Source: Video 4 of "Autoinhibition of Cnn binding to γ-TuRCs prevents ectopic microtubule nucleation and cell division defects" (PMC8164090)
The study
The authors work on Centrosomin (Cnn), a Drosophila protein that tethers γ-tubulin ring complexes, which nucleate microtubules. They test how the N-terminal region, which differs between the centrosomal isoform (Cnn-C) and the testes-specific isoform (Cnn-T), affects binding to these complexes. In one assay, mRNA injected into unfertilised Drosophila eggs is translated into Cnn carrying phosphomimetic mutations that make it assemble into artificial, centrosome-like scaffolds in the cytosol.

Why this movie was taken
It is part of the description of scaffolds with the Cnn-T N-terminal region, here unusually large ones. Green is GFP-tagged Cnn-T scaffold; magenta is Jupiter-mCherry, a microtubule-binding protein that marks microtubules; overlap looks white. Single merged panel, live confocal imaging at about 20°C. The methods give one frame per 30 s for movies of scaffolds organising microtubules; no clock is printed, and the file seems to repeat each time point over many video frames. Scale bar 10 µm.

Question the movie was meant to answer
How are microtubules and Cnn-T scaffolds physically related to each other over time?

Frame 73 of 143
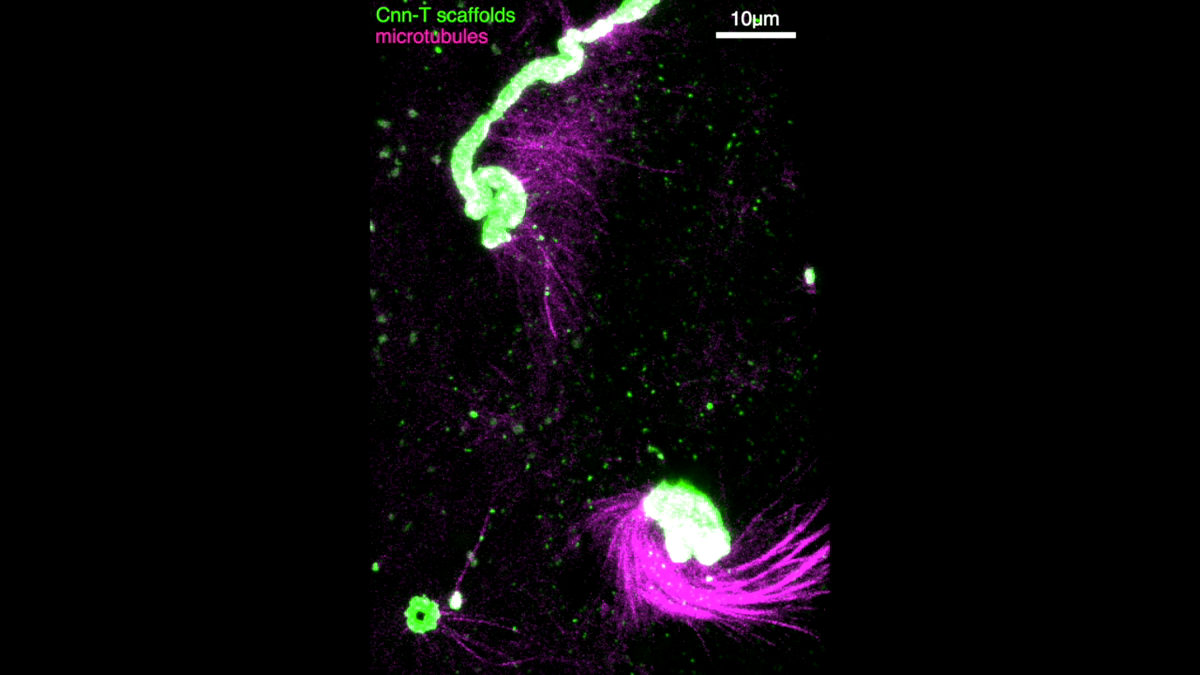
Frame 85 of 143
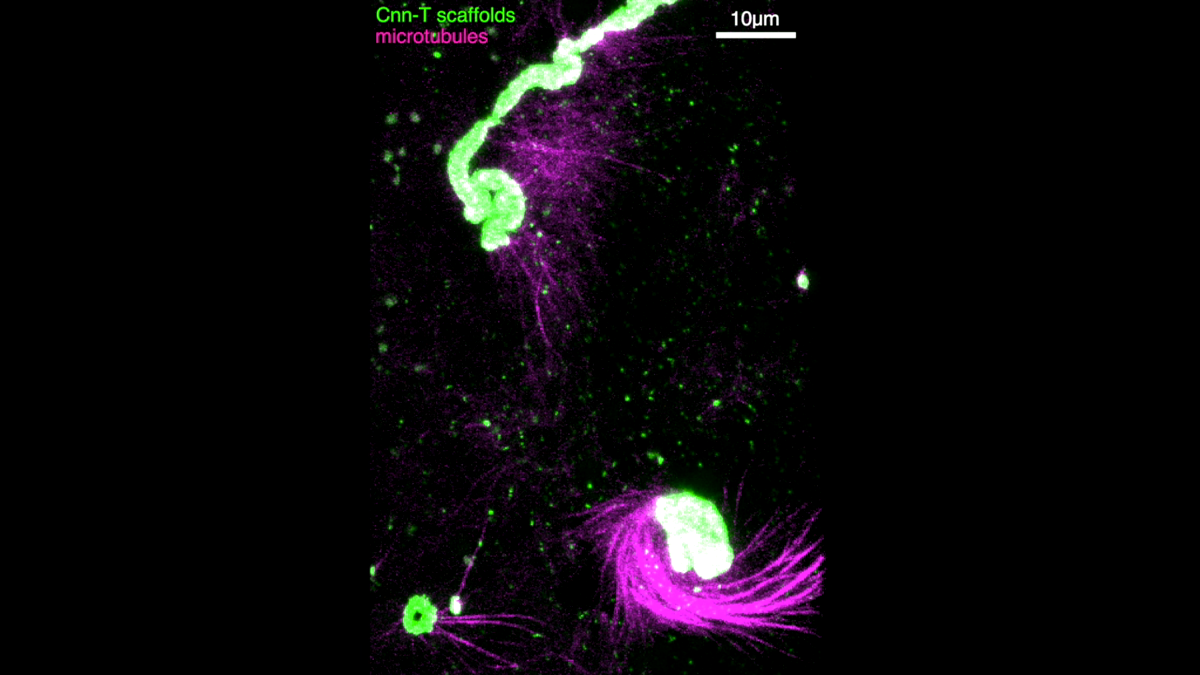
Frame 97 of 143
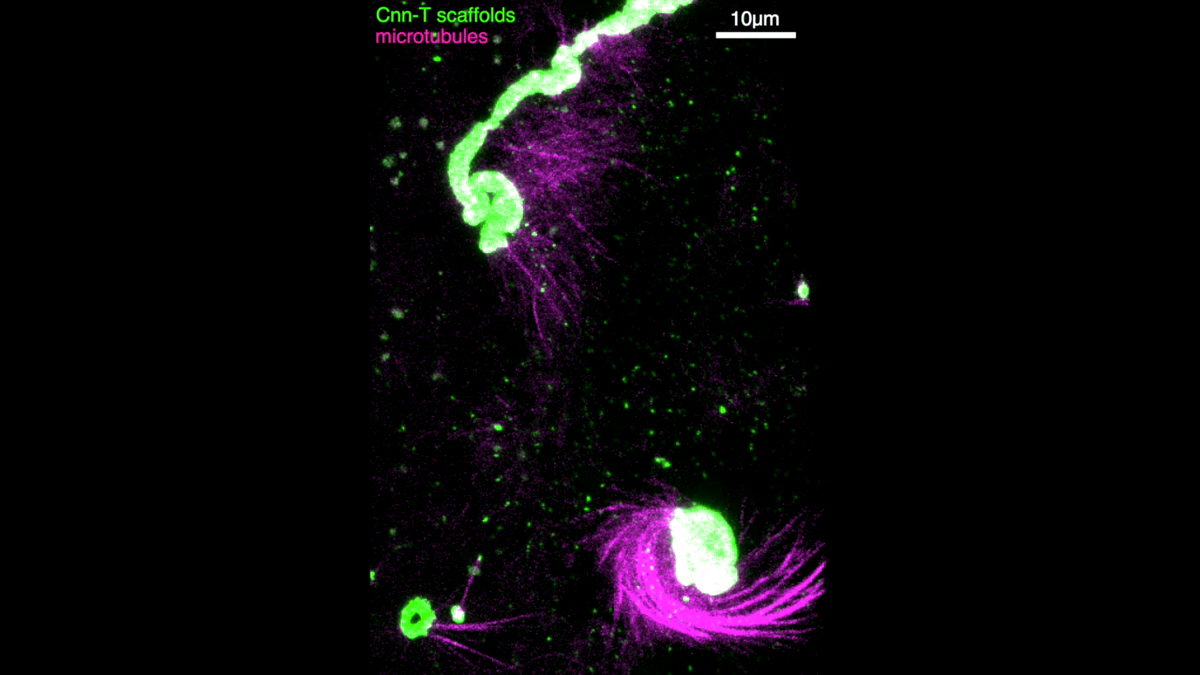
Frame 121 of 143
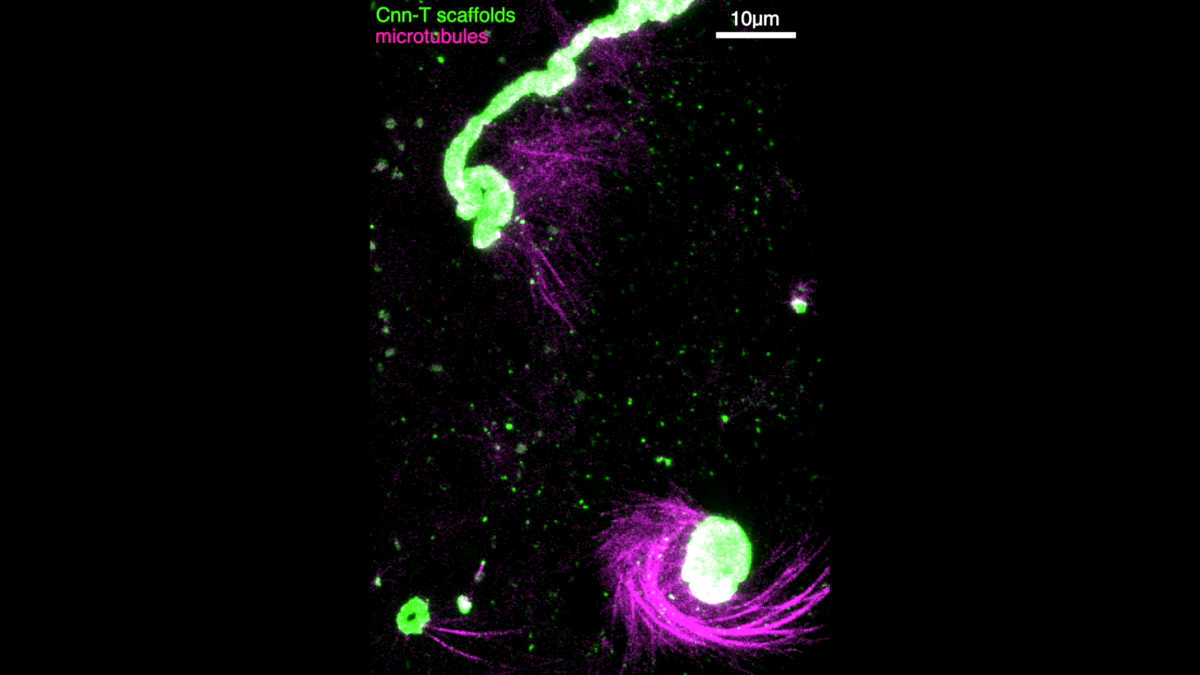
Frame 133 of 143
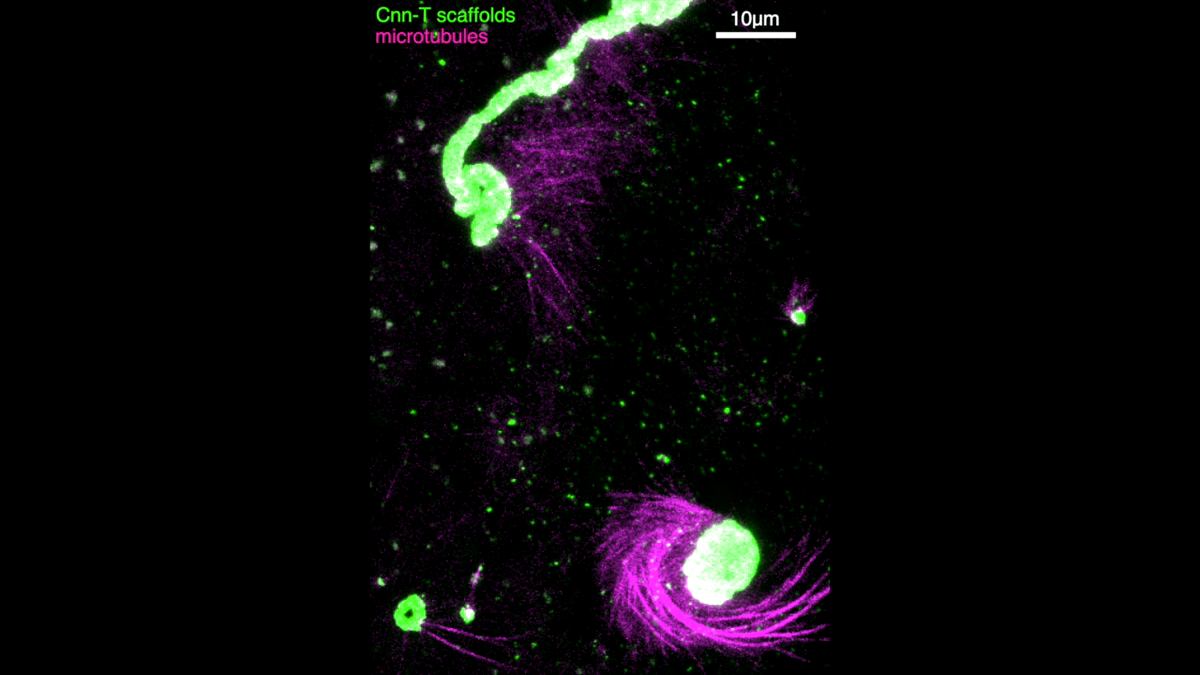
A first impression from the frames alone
A dim zone separates the scaffold from its densest bundles as the mass turns. Seen: early on, dense Jupiter signal abuts the underside. Later the brightest bundles run round the mass beyond a dimmer band, and the clearest direct contact is at one corner. Puncta sit along the edge of the arc. Inference: many microtubules may have slipped off or been released and bundled, leaving a corner anchor, so the array would be a cage wound round the scaffold rather than a brush rooted over it. Alternatively, bases rise out of the plane. This goes to the movie's own question, because physical association need not mean end-on tethering.

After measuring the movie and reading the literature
Gap opens as a microtubule-bearing mass turns away
In one giant artificial centrosome-like mass that turned, a dimmer zone opened beside it when the mass moved away from specks in its microtubule bundles; the specks later moved with it, so full release is unlikely, but the movie cannot show whether each microtubule stayed attached.

What would settle this cannot be done here: no z-stack, minus-end marker or separate channel exists, and early signal is clipped. Whether individual microtubules stay attached is untested, and everything below comes from one scaffold.

The dim zone is real in part. Over twelve time points the mass turns about 130 degrees and also moves. Under its lobes, Jupiter signal near the surface drops from saturation to 142 while the bundles peak 3-3.5 µm out. One of three sectors shows no clear band, and at the right end the dim wedge was present from the start while bundles moved inward. Fade explains some of the drop but not all: 16% in an unclipped aster against at least 35% in the band. The zone is not empty; it stays several times brighter than the bare side.

How it opens is informative. I tracked three bright GFP specks. While the gap opens, two of them (A and B) fit 'still in the lab' better than 'turning with the scaffold' in 7 of 8 steps: the scaffold moves away from them. Afterwards all three fit turning with the scaffold better, 9 of 9 steps, one of them barely. Lines joining the specks turn about as much as the mass in 3 of 3 pairs, with one pair 19 degrees ahead and two pairs shortening. Over all 92 inner-speck steps no model wins. My first measure, angle about the centroid, was misleading, because a still speck scores nearly as high.

Late in the movie, texture in the underside band slants at 31-48 degrees to the surface normal and exceeds noise in 5 of 6 sector-times (4 of 6 in an earlier noise run). Across all sectors from t7 only 7 of 15 exceed noise, and none at t8.

Full release into a loose cage is therefore unlikely, though a cage towed by one corner is not excluded. The simplest account is the authors': attached microtubules dragged by a turning scaffold, with slanted or out-of-plane bases making the dim zone. I put this at about 60%. Slack, stretch or partial detachment of the inner layer is about 20%. Roll and lobe withdrawal probably contribute: edge retreat accounts for more than half the gap at one speck but little at the other.

Figs 1-3 and the review history show no such zone. No other movie opened has a turning giant. In vitro, a human relative of Cnn suppresses release from gamma-TuRC, which is only indirect support. What is left as new is small: a dim zone, and specks first left behind and then carried, in one scaffold.

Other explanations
1. Partial detachment, or compliant stretching of an inner bundled layer (about 20%). For: A and B nearly still in the lab while the scaffold leaves, 7 of 8 steps; A's distance from the centroid grows 1.24 µm (t4-t9) while the edge on its ray retreats only 0.3 µm. Against: later co-movement, 9 of 9 steps; signal in the band. Puncta are GFP specks, not microtubule ends.

2. Wholesale release into a cage with one corner anchor (about 8%). For: gap and bright corner. Against: late co-movement, filled band, late oblique texture, array following the rooting face. A cage tied at one corner could itself be towed, so it is not excluded.

3. Roll out of plane or lobe withdrawal as the main cause (about 10% alone; likely a contributor). For: lobes become a smooth oval, area 79.7 to 74.8 µm2 and solidity 0.94 to 0.97; on B's ray the edge retreats 1.2 µm. Against: this does not account for A.

4. Clipping and fade alone (about 2%). For: early saturation and fade. Against: the puncta gap, measured in green, grows too.

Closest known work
Nearest: PMC8164090 (source, opened): same scaffold; reports rotation, drag and robust anchoring. Left as new: the dim band and the order of events (scaffold first moves off the inner puncta, then carries them), in one scaffold.
PMC3988887 (opened): phosphomimetic Cnn scaffolds organise dynamic asters in unfertilised eggs; passages read have no rotation or gap.
PMC10940162 (opened): in vitro, microtubules almost never detach from gamma-TuRC alone or with CDK5RAP2, which suppresses CAMSAP-driven release; human proteins, no rotation, only indirect.
PMC12273628 (opened): CDK5RAP2 scaffolds make asters; the search for rotat/detach/gap returned introductory passages only.
PMC10497398 (opened): gamma-tubulin complex recruitment, cites source scaffolds.
PMC11804907 (opened): solid-like Cnn scaffold; Cnn spreads along microtubules as flares, a possible parallel to the puncta.
PMC8253823 (not opened; abstract): release and capture in Drosophila salivary gland, different system.

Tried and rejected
CORRECTED on re-check: I first read the 109 and 112 deg turned by puncta A and B about the mass centroid as proof of co-rotation. Because the mass also translates, puncta standing still would show 77 and 94 deg, so that measure is dropped. I also first put about half or more of the gap down to edge retreat; that holds for B (1.2 of 2.0 µm) but not A (0.3 of 1.55 µm).
Matching all puncta to rotation fractions: 8-28% within 3 px, not discriminating; repeated against three models, no winner (92 steps, 18-20 matches within 4 px each).
Texture at t2-t6 not interpreted because of saturation. Red-annulus cross-correlation is kept only as weak evidence.
Punctum C starts 5.4 µm from the mass and nears 1.5 µm, so it does not mark an anchored base; only its t6-t11 motion is used.

